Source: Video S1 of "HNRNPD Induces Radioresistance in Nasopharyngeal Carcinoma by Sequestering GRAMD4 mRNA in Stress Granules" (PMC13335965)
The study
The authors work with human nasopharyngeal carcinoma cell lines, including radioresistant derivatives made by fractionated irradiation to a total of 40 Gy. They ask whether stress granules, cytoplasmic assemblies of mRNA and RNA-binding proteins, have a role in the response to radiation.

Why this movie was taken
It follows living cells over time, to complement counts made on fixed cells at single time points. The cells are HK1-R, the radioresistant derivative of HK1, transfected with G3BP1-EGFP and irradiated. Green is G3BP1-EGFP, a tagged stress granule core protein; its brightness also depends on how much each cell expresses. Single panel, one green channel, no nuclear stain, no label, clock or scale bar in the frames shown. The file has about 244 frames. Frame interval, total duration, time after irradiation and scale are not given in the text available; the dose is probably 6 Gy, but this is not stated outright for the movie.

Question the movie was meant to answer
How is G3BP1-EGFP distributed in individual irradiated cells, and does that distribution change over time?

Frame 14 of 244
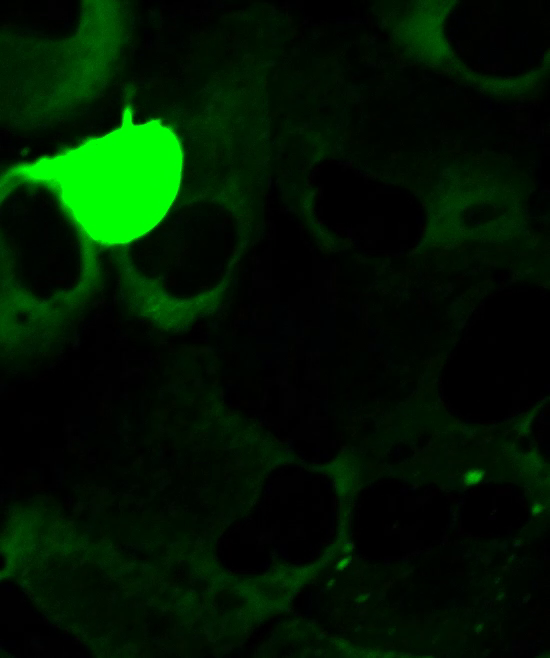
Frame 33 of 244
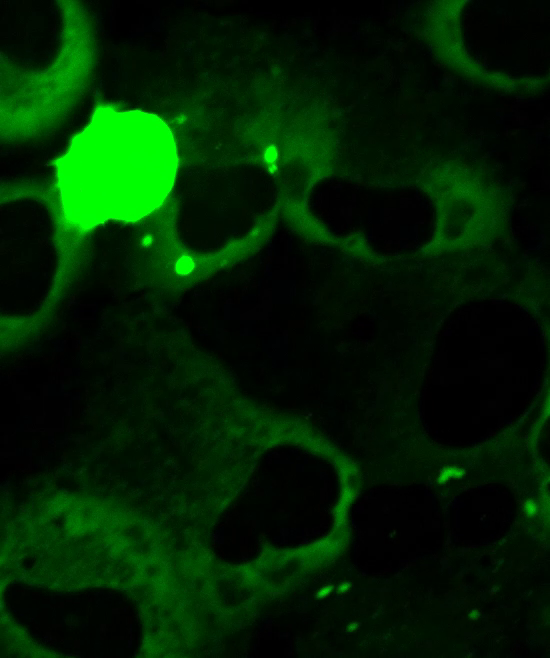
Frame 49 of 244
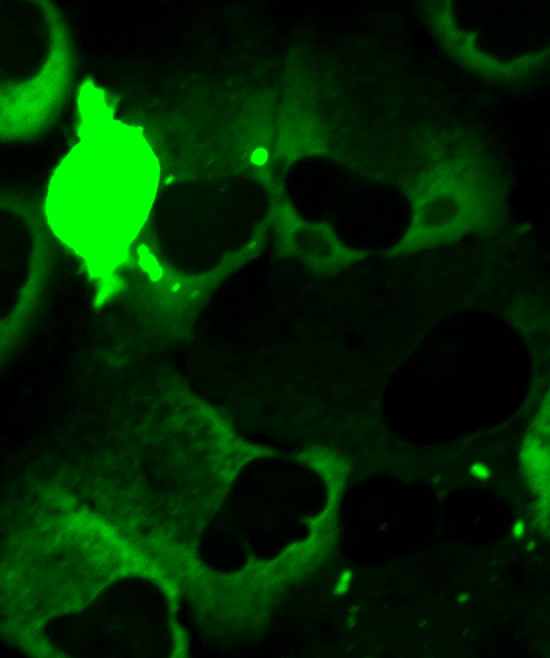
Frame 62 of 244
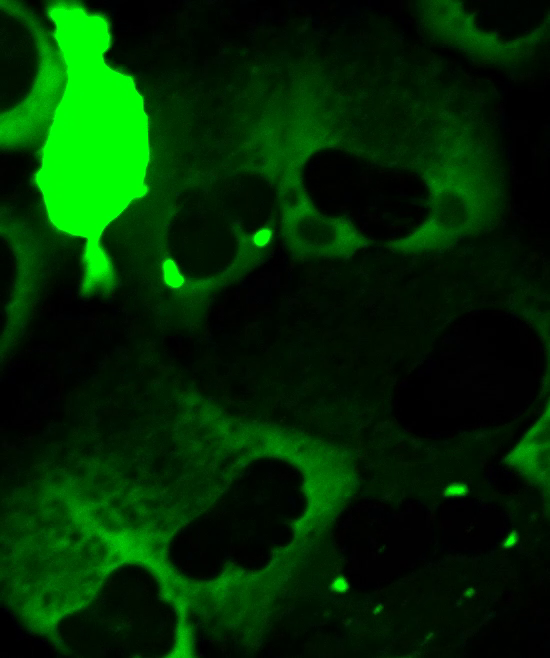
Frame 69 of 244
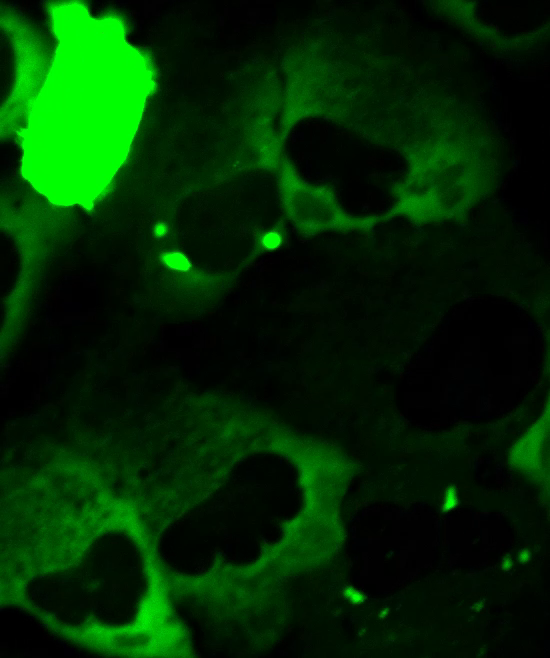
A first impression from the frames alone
Granules form at very low reporter level and stay similar in number and size while dispersed G3BP1-EGFP rises many-fold. Seen: foci are present by frames 7-14, when this cytoplasm is among the dimmest. By 223-244 the dispersed signal is much higher (earlier notes estimate about twenty-fold), yet the cell still holds a modest set of foci. Known: in a simple one-component condensate above threshold, extra protein should mainly enlarge the dense phase while the dilute phase stays near saturation. Inference: G3BP1 amount is probably not what limits granules here. Available untranslated mRNA, a partner or a G3BP1 modification may set granule mass. Endogenous G3BP1 and cell thickening complicate this.

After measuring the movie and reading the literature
Granules form early; background protein brightens only later
In one irradiated cancer cell, bright protein clumps appeared while the surrounding protein signal stayed low and flat; when that signal later rose several-fold on screen the clumps also grew, but less, and blur, a clipped display and changing cell shape could account for most of the difference.

The finding concerns a two-nucleus cell at lower right whose G3BP1-EGFP granules were said to appear at very low reporter level and then stay similar while dispersed protein rose about twenty-fold. The tests that would decide it (unsaturated z-stacks, a volume marker, an mRNA probe, endogenous G3BP1) cannot be run on this movie.

The first half holds in one of one measurable cell. Frame 1 shows no granules; foci appear by frames 5-7 and bright ones by frame 14. Meanwhile the dispersed signal is flat, 13-17 display units through frame 105, as granule signal rises to a plateau by about frame 45. A granule-free neighbour rises from 10 to 74 over frames 1-49, so common gain does not explain the flat trace.

The second half fails as worded, in zero of two granular cells. In the named cell dispersed signal climbs only from about frame 113, to 88.5: 5.5-fold on the display. Black is clipped and nuclear signal climbs in step (r = 0.98); subtracting it leaves 3.2-fold. In the scalloped neighbour, nuclear level at matched cytoplasm goes from 3.8 to 16.1 between frames 49 and 181, so late frames probably carry more out-of-focus light from thicker cells (inference).

Granules grow as well. Count goes from 7.2 to 10.0 and area from 992 to 1456 pixels, in a region shrunk to 0.71. Simulated clipping puts the true granule increase at 1.6-2.1-fold, or up to 3.5-fold with a tight polygon. Growth proportional to the raw 5.5-fold rise is rejected; per region area, about 2.2-3-fold is close to the haze-corrected dispersed rise. In the second granular cell, dispersed signal rises 4.0-fold while count goes from 3.3 to 14.0 and area 2.7-fold. That speaks against unchanged granules as a rule. A third cell was uninformative.

That G3BP1 is not limiting is therefore neither shown nor excluded. Endogenous G3BP1 is unseen, so low EGFP does not mean low G3BP1. Loss of dilute-phase buffering is known for multicomponent condensates (PMC8289413), so a firm result would still be a new case of a known kind.

The source paper uses the movie to say granules are dynamic. No plot of dispersed signal against granule mass was found in the passages, legends and Figures 1, 4 and 5 examined. Figure S1 images could not be opened. Figure 5 blots suggest total G3BP1 is steady with dose while its granule fraction rises, which fits phase one.

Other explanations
(a) G3BP1 is not limiting; untranslated mRNA, a partner or a G3BP1 modification sets granule mass (the reader's inference). FOR: granules in the named cell did not follow the raw 5.5-fold rise, and dilute-phase buffering fails in multicomponent condensates (PMC8289413). AGAINST: per region area the granule rise (about 2.2-3-fold) is close to the haze-corrected dispersed rise (3.2-fold); in the second granular cell count and area rise with dispersed signal; no RNA, partner or endogenous G3BP1 is measured. Probability 0.15.

(b) Simple one-component threshold behaviour. FOR: flat dispersed signal during granule growth in phase 1. AGAINST: dispersed signal climbs later with granules present, in 2 of 2 granular cells; the flat phase can also mean little reporter synthesis. Probability 0.05.

(c) Display clipping alone. FOR: black and white are both clipped. AGAINST: simulated clipping still rejects growth proportional to the raw rise, and changes differ between cells. Probability 0.15.

(d) Granules dissolve into the dispersed pool. FOR: granule excess dips at frames 107-125 as dispersed signal starts up. AGAINST: granules are then at the lower image edge, and granule signal recovers while dispersed signal keeps rising. Probability 0.05.

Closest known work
PMC8289413 (opened), the nearest opened: Same: in multicomponent condensates the dilute level of one component is not clamped as its amount rises; cites Riback et al. 2020 cell experiments. Differs: modelling, replotted data are for NPM1. What is left as new: only a single-cell time course with radiation-induced granules, not a principle.

PMC6642089 (opened): Same: RNA influences condensate size in cells. Differs: artificial ferritin/Pumilio scaffold.

PMC13036192 (opened): review; says G3BP1 overexpression alone is sufficient to drive granule assembly. Differs: no single-cell level-against-mass data in the passages read; the bright granule-free neighbour here does not follow it.

PMC7733533 (tried as Riback et al. 2020; not in the open collection) and PMC7448383 (Yang et al. 2020, as cited; not open): from memory they treat G3BP1 dilute levels or G3BP1 threshold; not verified.

PMC13335965 (source; passages and Figures 1, 4, 5): radiation granules, no level-against-mass analysis found.

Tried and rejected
Repeated or spliced frames: no duplicates, no outlying jump. Whole-field gain change: rejected, the scalloped neighbour rises, falls and rises while this cell stays flat. Saturation as sole reason for weak granule growth: rejected by simulated clipping against the raw rise only; with the tight polygon f reaches 3.5, so it is not rejected against the haze-corrected rise. Twenty-fold rise: not reproduced. Small foci look doubled along one diagonal, also inside nuclei; autocorrelation found no fixed ghost offset, so small-focus counts remain uncertain. Late automatic nuclear areas merged and were not used. Second cell before frame 77: not measured, because the very bright neighbour touches it; so phase one has no replicate. Third cell: box too variable to use. A first script gave no output and was rewritten.

